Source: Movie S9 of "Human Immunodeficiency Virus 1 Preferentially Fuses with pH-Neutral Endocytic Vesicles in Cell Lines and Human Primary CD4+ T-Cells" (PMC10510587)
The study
The authors label HIV-1 pseudoviruses with three fluorescent markers and track single particles on living cells to ask where virus fusion takes place.

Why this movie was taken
It is one of the examples from activated primary human CD4+ T-cells, a relevant target cell. Pseudoviruses carrying the HXB2 envelope (HXB2pp) were bound in the cold, then warmed to 37 °C to start entry. Red, Gag-iCherry: viral content, which leaves the particle if it fuses. Blue, DiD: viral membrane dye, which is diluted if it spreads into the plasma membrane but stays punctate in a small membrane. Green, EcpH-ICAM1: sensor on the virus surface, quenched at acidic pH. Overlapping colours mix, so a particle with all three can look white. An arrow marks a particle. The movie opens with the merged colours; a later part is labelled Gag-iCherry only, and its exact layout is unsure. Confocal maximum projections of 8–12 planes, one stack every 18–35 s; HXB2 imaging lasted up to 120 min. Clock in minutes; scale bar 2 µm.

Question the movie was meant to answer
Does any of the three signals of the marked particle change over time, which and when, and how does the particle move?

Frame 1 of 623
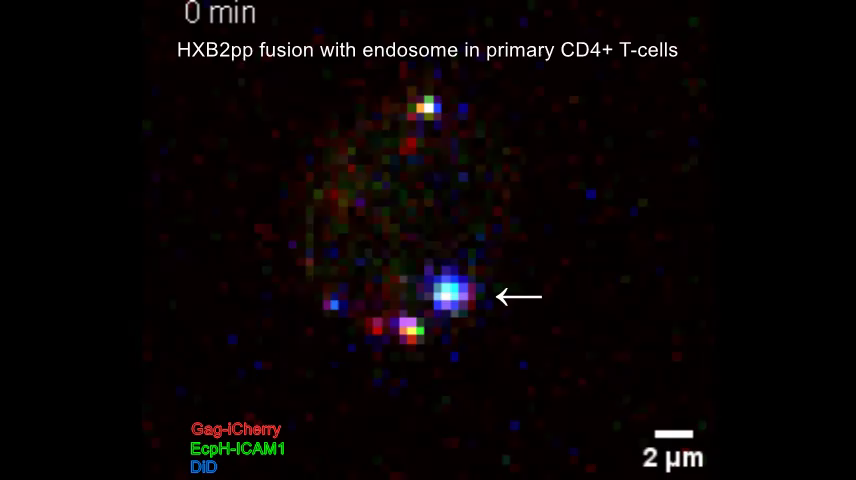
An activated CD4+ T cell, about 10 µm across and outlined only by faint background, carries several HXB2 pseudoviruses at the moment warming begins. In HIV-1 entry generally, Env binds CD4, then a coreceptor (CXCR4 for HXB2), and refolds gp41 to merge the viral and cell membranes; cold lets virus bind but blocks both fusion and endocytosis, so warming roughly synchronises the start.

The three markers help separate the possible routes. Fusion at the plasma membrane should release Gag-iCherry and let DiD spread away, whereas fusion inside an endosome should release Gag-iCherry while DiD stays punctate in the small vesicle membrane. EcpH-ICAM1 should dim if the particle's surroundings turn acidic, though a fusing endosome need not be acidic yet. One ambiguity remains: HXB2 particles carrying this sensor sometimes lose content through a spontaneous membrane defect, without fusing (PMC4749635).

The marked particle lies near the cell's edge and still carries all three signals: DiD dominates, with EcpH-ICAM1 and Gag-iCherry overlapping at its core. It therefore appears unfused, with its sensor unquenched, as expected for virus bound at the surface, although a projection cannot prove it is outside. Neighbouring particles differ in marker balance, probably from uneven labelling, so each must be judged against its own start. The title's "fusion with endosome" is the authors' conclusion; nothing here shows it yet.

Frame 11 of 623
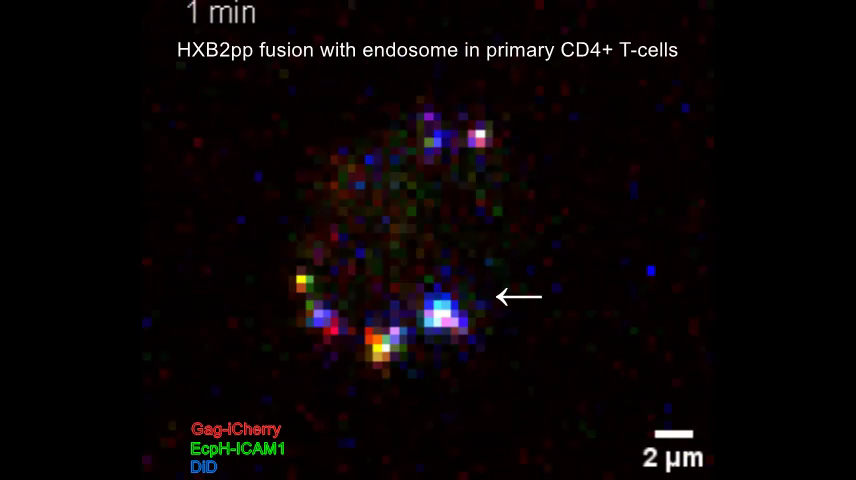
The marked virus has not fused during the first minute: its DiD stays concentrated, and Gag-iCherry and EcpH-ICAM1 still overlap it in a bright core. The retained EcpH-ICAM1 argues against strong acidification around it, but cannot distinguish the cell surface from a near-neutral early endosome. Its core looks slightly whiter, with a Gag-iCherry- and DiD-rich flank. The flank varies between stacks, so it may be a second virus close by or an offset between channels as particles move, rather than content escaping.

The particle shifts about 1 µm but stays near the cell's edge. The neighbour below it moves along the edge in the same rotational sense, as does the particle at the opposite pole if its identity is followed correctly. This suggests that the T cell is turning or its surface is flowing, carrying bound virus with it, so the displacement is not evidence of uptake. Other particles become visible along the opposite flank, probably brought into the imaged planes.

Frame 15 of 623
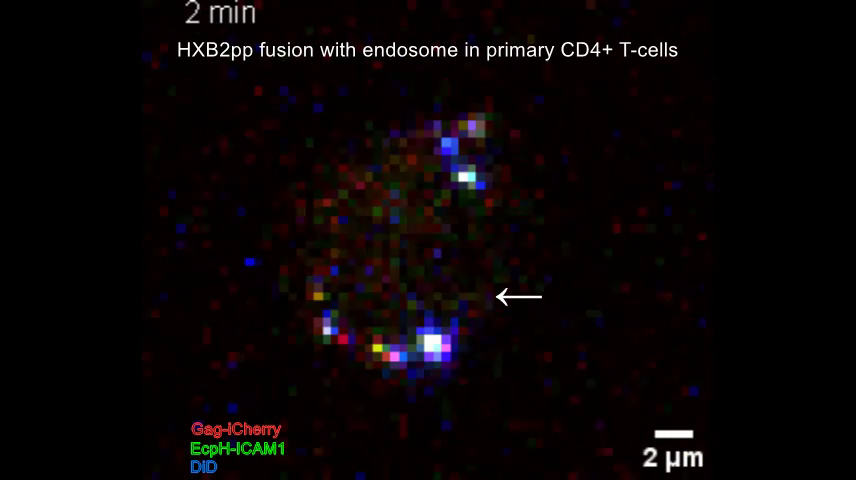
The marked virus remains unfused about two minutes into warming: its core still carries Gag-iCherry and EcpH-ICAM1 within concentrated DiD, and the three now overlap more squarely. Content has not been lost, the membrane dye has not spread and the sensor is not quenched, so neither fusion nor strong acidification is seen. The Gag-iCherry- and DiD-rich flank shrinks and returns, which fits channel offset or a close second particle better than content escape.

The virus moves about 1.5 µm outward, toward the cell's edge, and closes on its neighbour. Particles on the opposite flank slide along the edge toward them both, so the virions are converging. Rigid turning, which I suggested earlier, cannot explain this alone; the T cell is probably also changing shape or its surface is flowing, or the virus is moving independently. Outward movement gives no support for uptake, though a projection cannot exclude it. Another triple-labelled particle appears near the far pole, probably by entering the imaged planes. The dimming of some neighbours needs to persist before it counts as an event.

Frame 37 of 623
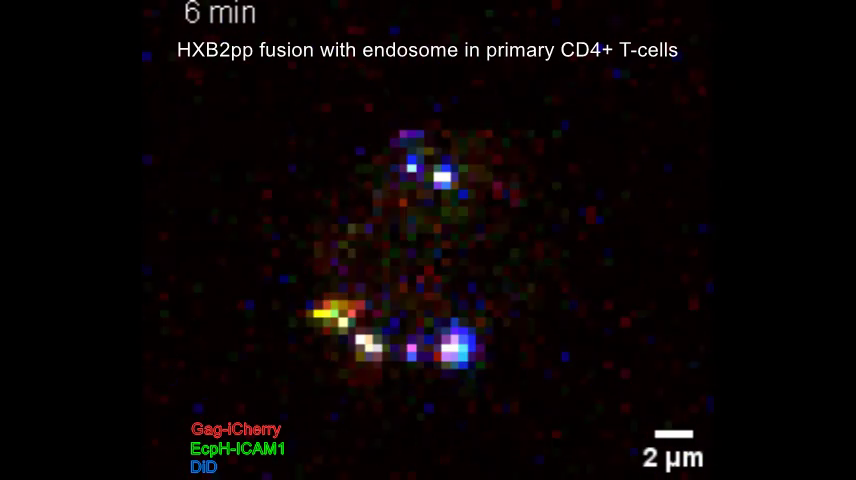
The marked virus still shows no lasting sign of fusion or acidification at 6 min. Its Gag-iCherry looks weaker relative to EcpH-ICAM1 and DiD at about 3–4 min, but then recovers. Fusion should release content irreversibly, so this dip more likely reflects noise, focus or channel offset than release. DiD remains concentrated and EcpH-ICAM1 stays bright, which argues against even a mildly acidic compartment: this sensor is nearly fully quenched by about pH 6.3 (PMC4749635). The cell surface and a near-neutral endosome both remain possible. The Gag-iCherry-rich side has swapped flanks, which again fits offset or two closely apposed particles.

The virus slows, drifting only about 1 µm along the edge, as expected if it remains tethered there; the marker arrow has gone, so its identity now rests on continuity. Particles at the far pole and opposite flank move in the same rotational sense, so cell turning or surface flow probably contributes. On that flank, DiD-poor virions brighten in Gag-iCherry and EcpH-ICAM1 as they cluster. They have kept their content, so their low DiD probably reflects labelling rather than fusion.

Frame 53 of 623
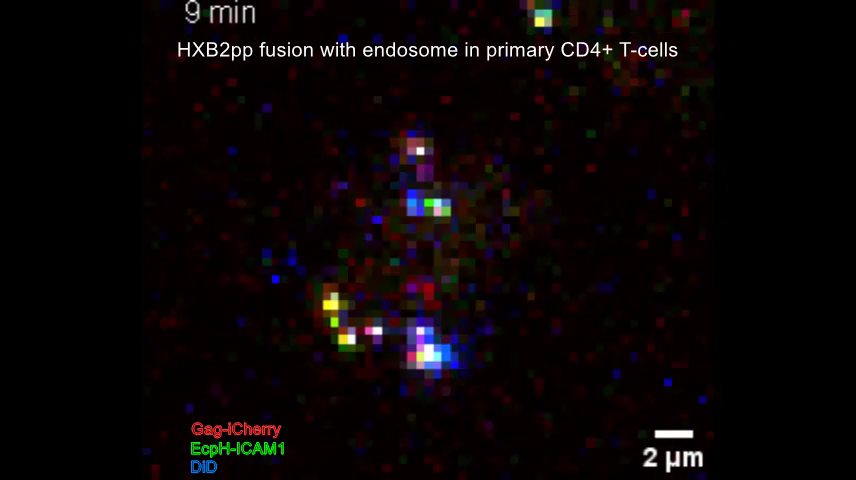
The marked virus, if continuity is right, is still unfused at 9 min: concentrated DiD surrounds a core that keeps both Gag-iCherry and EcpH-ICAM1. Gag-iCherry briefly separates toward one side of the core at about 6 min, then overlaps again. A fused particle would not regain its content, so this is not release, and the persistent EcpH-ICAM1 argues against strong acidification.

The virus drifts about 1 µm along the cell's edge toward the opposite-flank cluster, which barely advances. A smaller neighbour closes in and stays against its inner side, so the two may share a membrane patch or compartment; signals there can no longer be assigned cleanly to one virion.

At the far pole, two DiD-bearing virions move about 1.5 µm inward in projection, while a Gag-iCherry-bearing particle becomes visible behind them. These unequal motions favour surface flow, shape change or separate transport over rigid turning. Inward displacement alone cannot distinguish uptake from sliding over the cell's upper or lower surface.

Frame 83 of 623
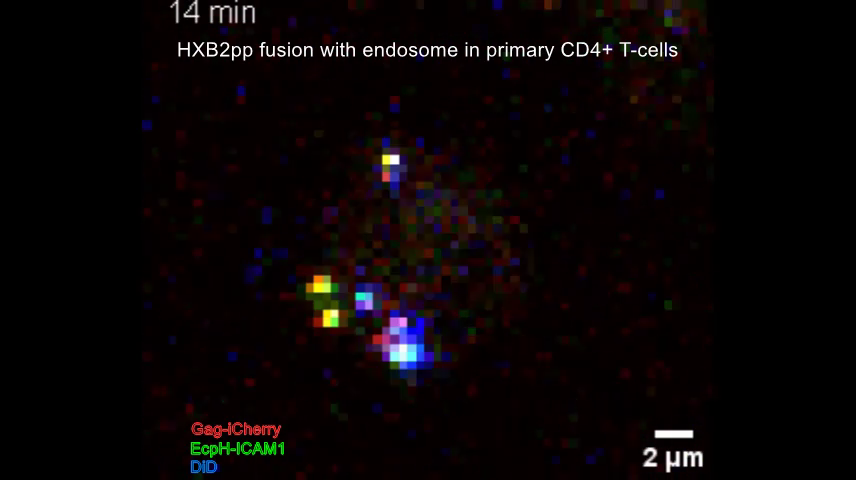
The marked virus has not visibly fused by 14 min. Its core keeps Gag-iCherry close to its earlier level with EcpH-ICAM1 and concentrated DiD, giving no sign of content release, membrane-dye dilution or strong acidification. Gag-iCherry weakens by about a third at 13 min but is back in the next stack; release should not reverse, so this is noise, focus or channel offset. Some Gag-iCherry also lies on the flank and in the apposed neighbour.

The virus drifts over 1 µm toward the opposite flank, with its neighbour still attached. The DiD-poor cluster and the outer far-pole particle shift in broadly the same direction, so this displacement is better explained by cell translation or sample drift than by the turning suggested earlier.

The inner far-pole virion dims, with EcpH-ICAM1 relatively prominent at 13 min, then disappears. Near-simultaneous loss of all its signals fits departure from the imaged planes or detachment; plasma-membrane fusion is possible but unproven.

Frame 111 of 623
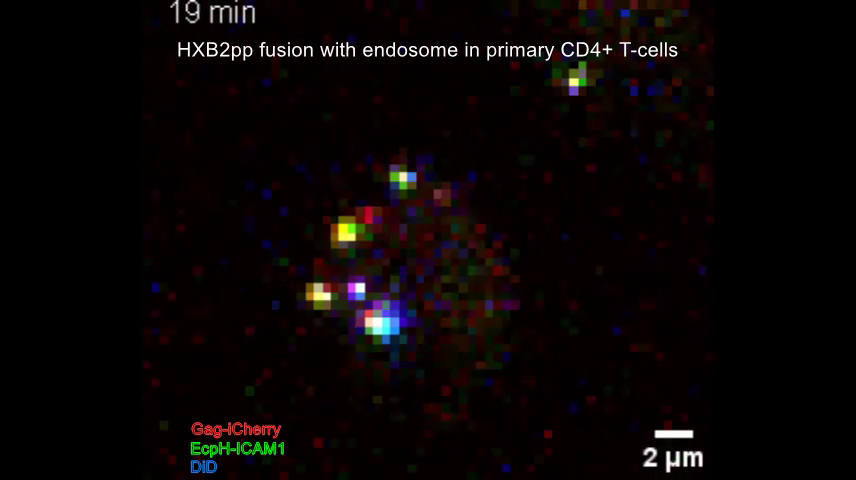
The marked virus, if continuity holds, is still unfused at 19 min. Gag-iCherry overlaps EcpH-ICAM1 and concentrated DiD in its core until about 17 min, then weakens over several stacks to about half by 18.7 min and has begun to recover by 19 min. EcpH-ICAM1 and DiD stay bright through the dip, so loss of focus alone does not explain it; offset between channels, or content-bearing particles shifting around the core, could. A recovering signal is not content release. The apposed neighbour is hard to separate from the virus, so some core content could belong to it. The persistent EcpH-ICAM1 again argues against strong acidification.

The virus moves about 2 µm, mostly late in the interval, toward the far pole and opposite flank. The DiD-poor pair separates: one virion travels several micrometres along the cell's edge after about 16 min while its partner lags, keeping Gag-iCherry and EcpH-ICAM1. Such unequal movement probably reflects local surface flow or separate transport, not just cell or sample drift. A Gag-iCherry-only spot appears nearby at 18 min, but its origin is unclear.

Inward of the far pole, a DiD- and EcpH-ICAM1-bearing particle surfaces at 16 min and fades again. If it is the virion that vanished earlier, that loss was departure from the imaged planes rather than fusion.

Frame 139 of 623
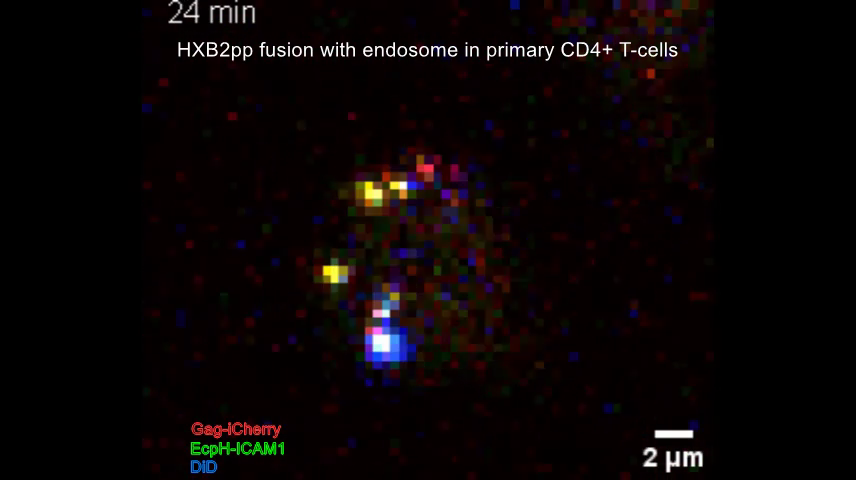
The marked virus, if continuity holds, remains unfused at 24 min. Gag-iCherry weakens in its core around 20 min, leaving EcpH-ICAM1 and DiD dominant, but overlaps them again by 22–24 min; this is another reversible dip, not content release. DiD stays concentrated, and the bright triple-labelled core shows the sensor is not strongly quenched, so any endosome holding it would still have to be near neutral.

A smaller triple-labelled virion, separate at 19 min, comes up against the inner side of the marked virus by about 20 min and stays close, so content signal there may again be shared.

The marked virus drifts about 1 µm away from the far pole, while both DiD-poor virions travel 1.5–2.5 µm along the edge toward it, the leading one nearly reaching the far-pole particle. Such opposed motion rules out simple cell translation and probably reflects local surface flow, shape change or independent transport. Gag-iCherry-dominated spots gather near that pole; without tracked origins, they are not evidence of fusion or sensor quenching.

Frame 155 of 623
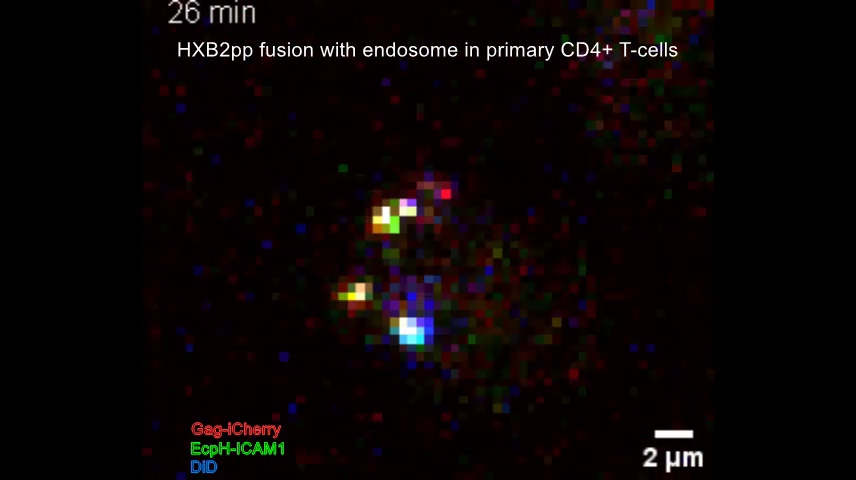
The marked virus, if continuity holds, is still unfused at 26 min. Its core keeps Gag-iCherry with EcpH-ICAM1 and concentrated DiD, while one flank is intermittently poor in Gag-iCherry; that flank shifts between stacks, so it fits channel offset better than content release. The persistent EcpH-ICAM1 again argues against strong acidification. The smaller virion on its inner side stops being resolvable after about 24 min, either merging into the same spot or leaving the imaged planes, so the core's content may belong to more than one particle.

The T cell itself appears to be moving: its faint body shifts several micrometres away from the DiD-poor flank, whereas all the virions follow by only about 1.5 µm and draw closer together, leaving them along its trailing side. In migrating T cells, surface flow carries bound material rearward toward the uropod, which probably contributes here and would refine the local flow I suggested earlier. The background is too weak to confirm a uropod, and this motion is not evidence of uptake.

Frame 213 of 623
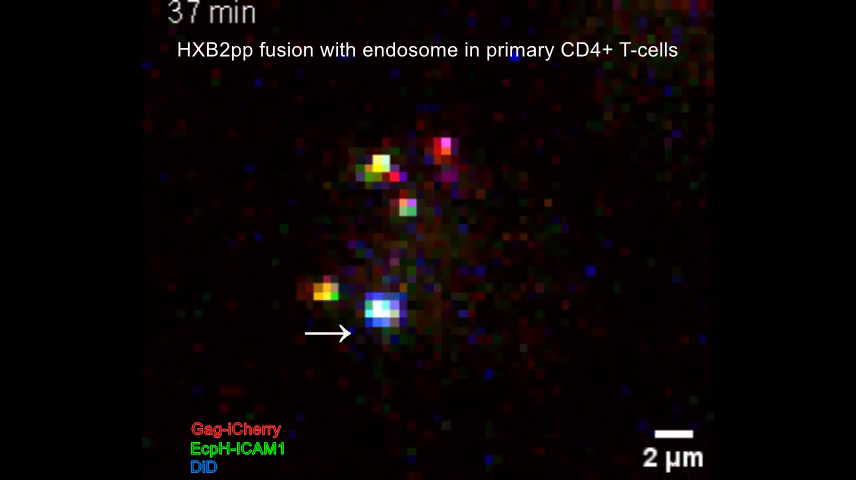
The marked virus is still unfused at 37 min. The arrow returns by 35 min at the DiD-rich virion, supporting the continuity I had relied on. Its Gag-iCherry weakens for a stack at 32 min and again at about 33–34 min. In the second dip EcpH-ICAM1 falls with it, as in a brief shift of focus, and both recover by 35 min and persist to 37 min, so content has not been released. DiD stays concentrated and EcpH-ICAM1 persists, so any enclosing endosome is not strongly acidic.

A smaller Gag-iCherry-bearing particle resolves on its inner side at 28 and 35 min. If it is the one I lost after 24 min, it had not merged permanently, and its comings and goings could explain some of the content flicker.

The marked virus drifts about 2 µm, outward and toward the far pole. A DiD-poor virion comes against it at about 30 min, then separates, so that contact was transient. Much of the far-pole group shifts 2–3 µm outward at that pole, in broadly the same direction but farther, so the gap widens and the earlier convergence is undone; the T cell is probably reshaping. One far-pole spot keeps Gag-iCherry and some DiD with little EcpH-ICAM1, either from acidic quenching or from poor sensor incorporation.

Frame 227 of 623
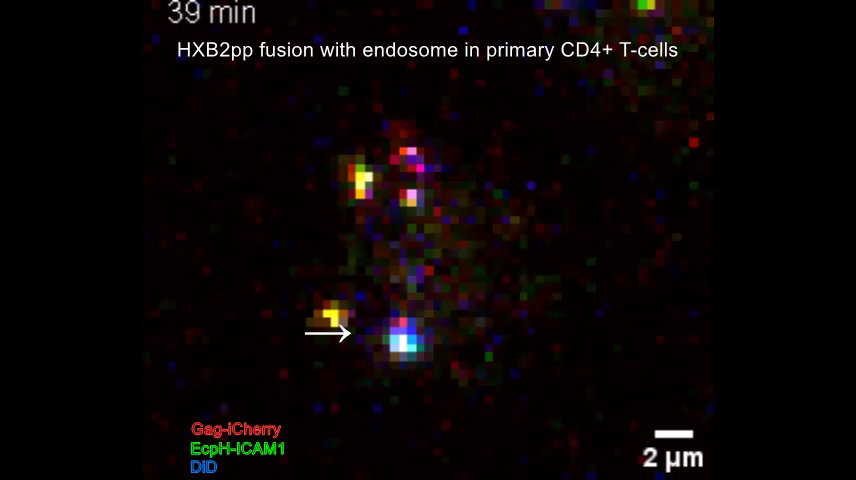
The marked virus remains unfused at 39 min. Gag-iCherry weakens in its core soon after 37 min, leaving EcpH-ICAM1 and DiD dominant, but is back within the next stack or two and stays, so content was not released. DiD remains concentrated, and persistent EcpH-ICAM1 again argues against strong acidification. By 39 min a small Gag-iCherry-rich spot lies on its inner side, either a closely apposed particle or channel offset during motion, since the core keeps its own content.

The virus travels nearly 2 µm farther from the far-pole group, and the nearby DiD-poor virion follows by just over 1 µm without touching it. The far-pole virions instead shift sideways and draw closer together. Such regional differences probably reflect continued reshaping or surface flow of the T cell, and do not show uptake.

The sensor-poor far-pole spot regains some EcpH-ICAM1 overlap at 38–39 min, though a neighbour could contribute; this weakens the case for lasting acidic quenching there.

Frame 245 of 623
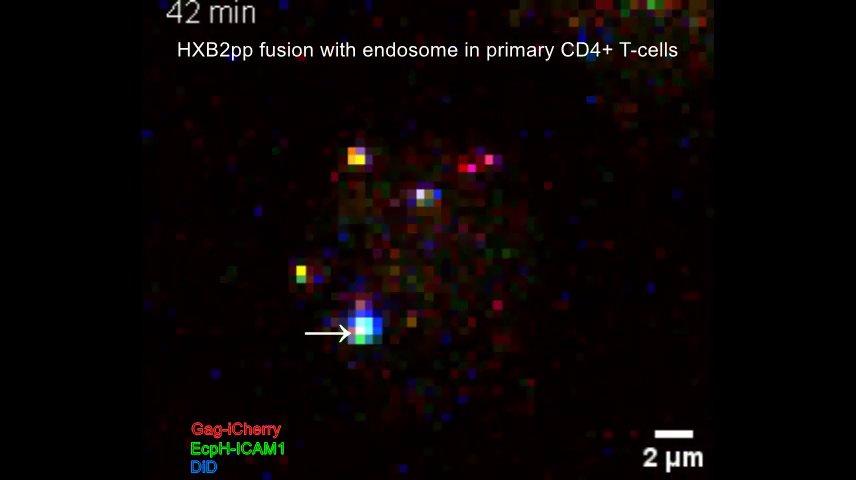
The marked virus has not clearly fused by 42 min. Its core repeatedly shows Gag-iCherry overlapping EcpH-ICAM1 and concentrated DiD through 41 min. Gag-iCherry is weaker in the last stack, where EcpH-ICAM1 and DiD dominate, but similar dips have recovered, so this one must persist to count as release. Bright EcpH-ICAM1 still argues against strong acidification. The small Gag-iCherry-rich spot stays on its inner side through most stacks, fading by 42 min, which favours an apposed particle over the channel offset I also considered.

The virus travels about 2 µm along the edge while the DiD-poor virion moves nearly 3 µm toward the far pole and the Gag-iCherry-rich far-pole pair moves 3 µm or more across it. All follow one rotational sense, so cell turning probably contributes again, with surface flow or reshaping explaining the unequal distances. That pair shows little EcpH-ICAM1 from about 40 min, which reopens quenching as a possibility, though poor sensor labelling or changing neighbours could explain it.

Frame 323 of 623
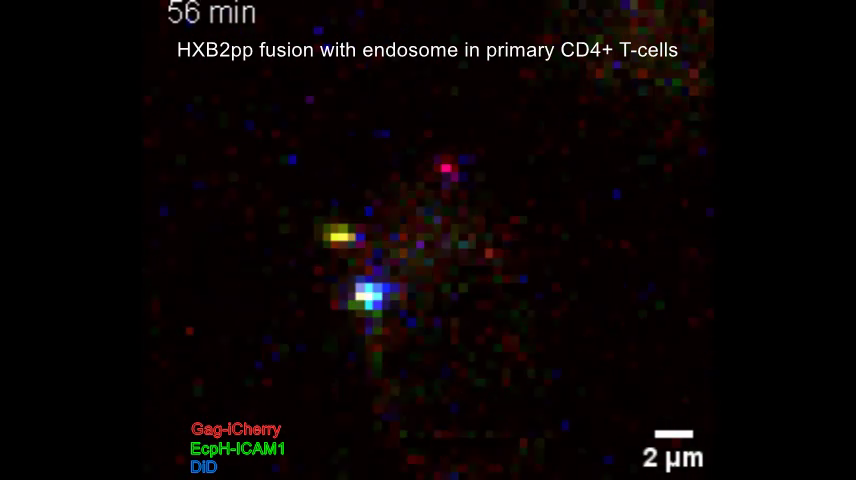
The marked virus still holds its content at 56 min. The Gag-iCherry dip at 42 min reverses by 44 min, so it was not release, and the core then shows all three markers in the views through 53 min. At 56 min one side of the core is Gag-iCherry-poor while the other keeps content, which channel offset or mixed particles could explain. DiD stays concentrated, and bright EcpH-ICAM1 again argues against strong acidification.

The Gag-iCherry-rich spot shifts around the core between 44 and 53 min, then is hard to resolve. This favours a separate virion tethered nearby or sharing a compartment.

The virus moves nearly 2 µm toward the far pole, mostly between 44 and 46 min, then wobbles within about 1 µm. Confinement fits either surface tethering or a slow endosome. Few other virions remain visible by 56 min; they probably left the imaged planes or detached, since several lost all their signals together. One DiD-poor virion near the marked one retains content and sensor, but its identity is uncertain.

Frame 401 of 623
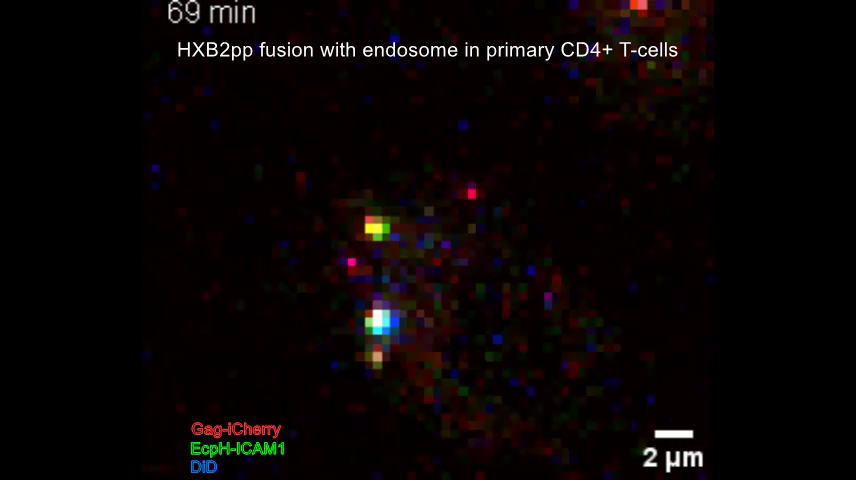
The marked virus, if continuity holds, still shows no sign of fusion at 69 min. Gag-iCherry overlaps EcpH-ICAM1 and concentrated DiD in its core at every view, so the one-sided content loss at 56 min was not release. Gag-iCherry mostly favours the outer side and DiD the inner flank, which fits channel offset or apposed particles. Bright EcpH-ICAM1 still argues against strong acidification.

The virus wobbles within about 1 µm until 65 min, then shifts nearly 2 µm along the cell's edge by 69 min. A DiD-poor particle lies against it at 62 min, is not resolved at 65 min and is close again at 67–69 min. If it is one virion, the two are probably not locked in one compartment.

Several particles return to view, supporting departure from the imaged planes as the cause of earlier losses. Some are Gag-iCherry-rich with little EcpH-ICAM1: they retain content, but acidic quenching and poor sensor labelling remain indistinguishable.

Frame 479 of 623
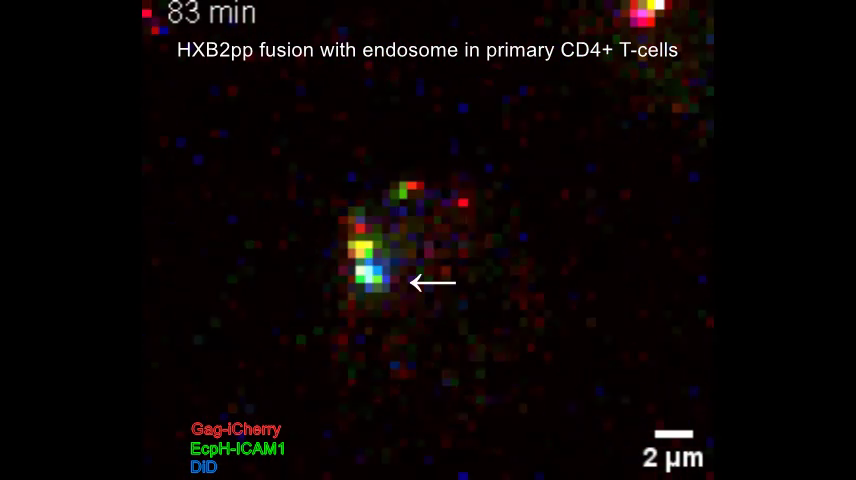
The marked virus probably loses its content near 78 min, though the loss is not yet secure. Gag-iCherry first falls at 73–75 min, but EcpH-ICAM1 and DiD also weaken in several of those stacks, and by 75 min the core has its Gag-iCherry back while a DiD-poor neighbour is resolved beside it; this was another reversible dip. Core Gag-iCherry is strong until 76.2 min, drops by about a third, then falls at 77.9 min to about a quarter of its usual level. It stays low for more than 3 min, longer than any earlier dip, while EcpH-ICAM1 and compact DiD mostly stay bright. A partial Gag-iCherry signal returns at 82–83 min, just as a DiD-poor, content-bearing virion comes within 1–1.5 µm and smaller content spots appear between them; these could supply it, but release is then less certain.

DiD remains punctate, arguing against fusion with the plasma membrane, and bright EcpH-ICAM1 argues against an acidic compartment. Lasting content loss with this pattern would fit fusion from a near-neutral endosome.

The virus travels nearly 3 µm toward the DiD-poor group, mostly by 78 min, then shifts sideways. That group resolves into several particles at 80 min, one of them close to the marked virus. Such separate paths suggest local surface flow or independent transport, but do not show when uptake occurred.

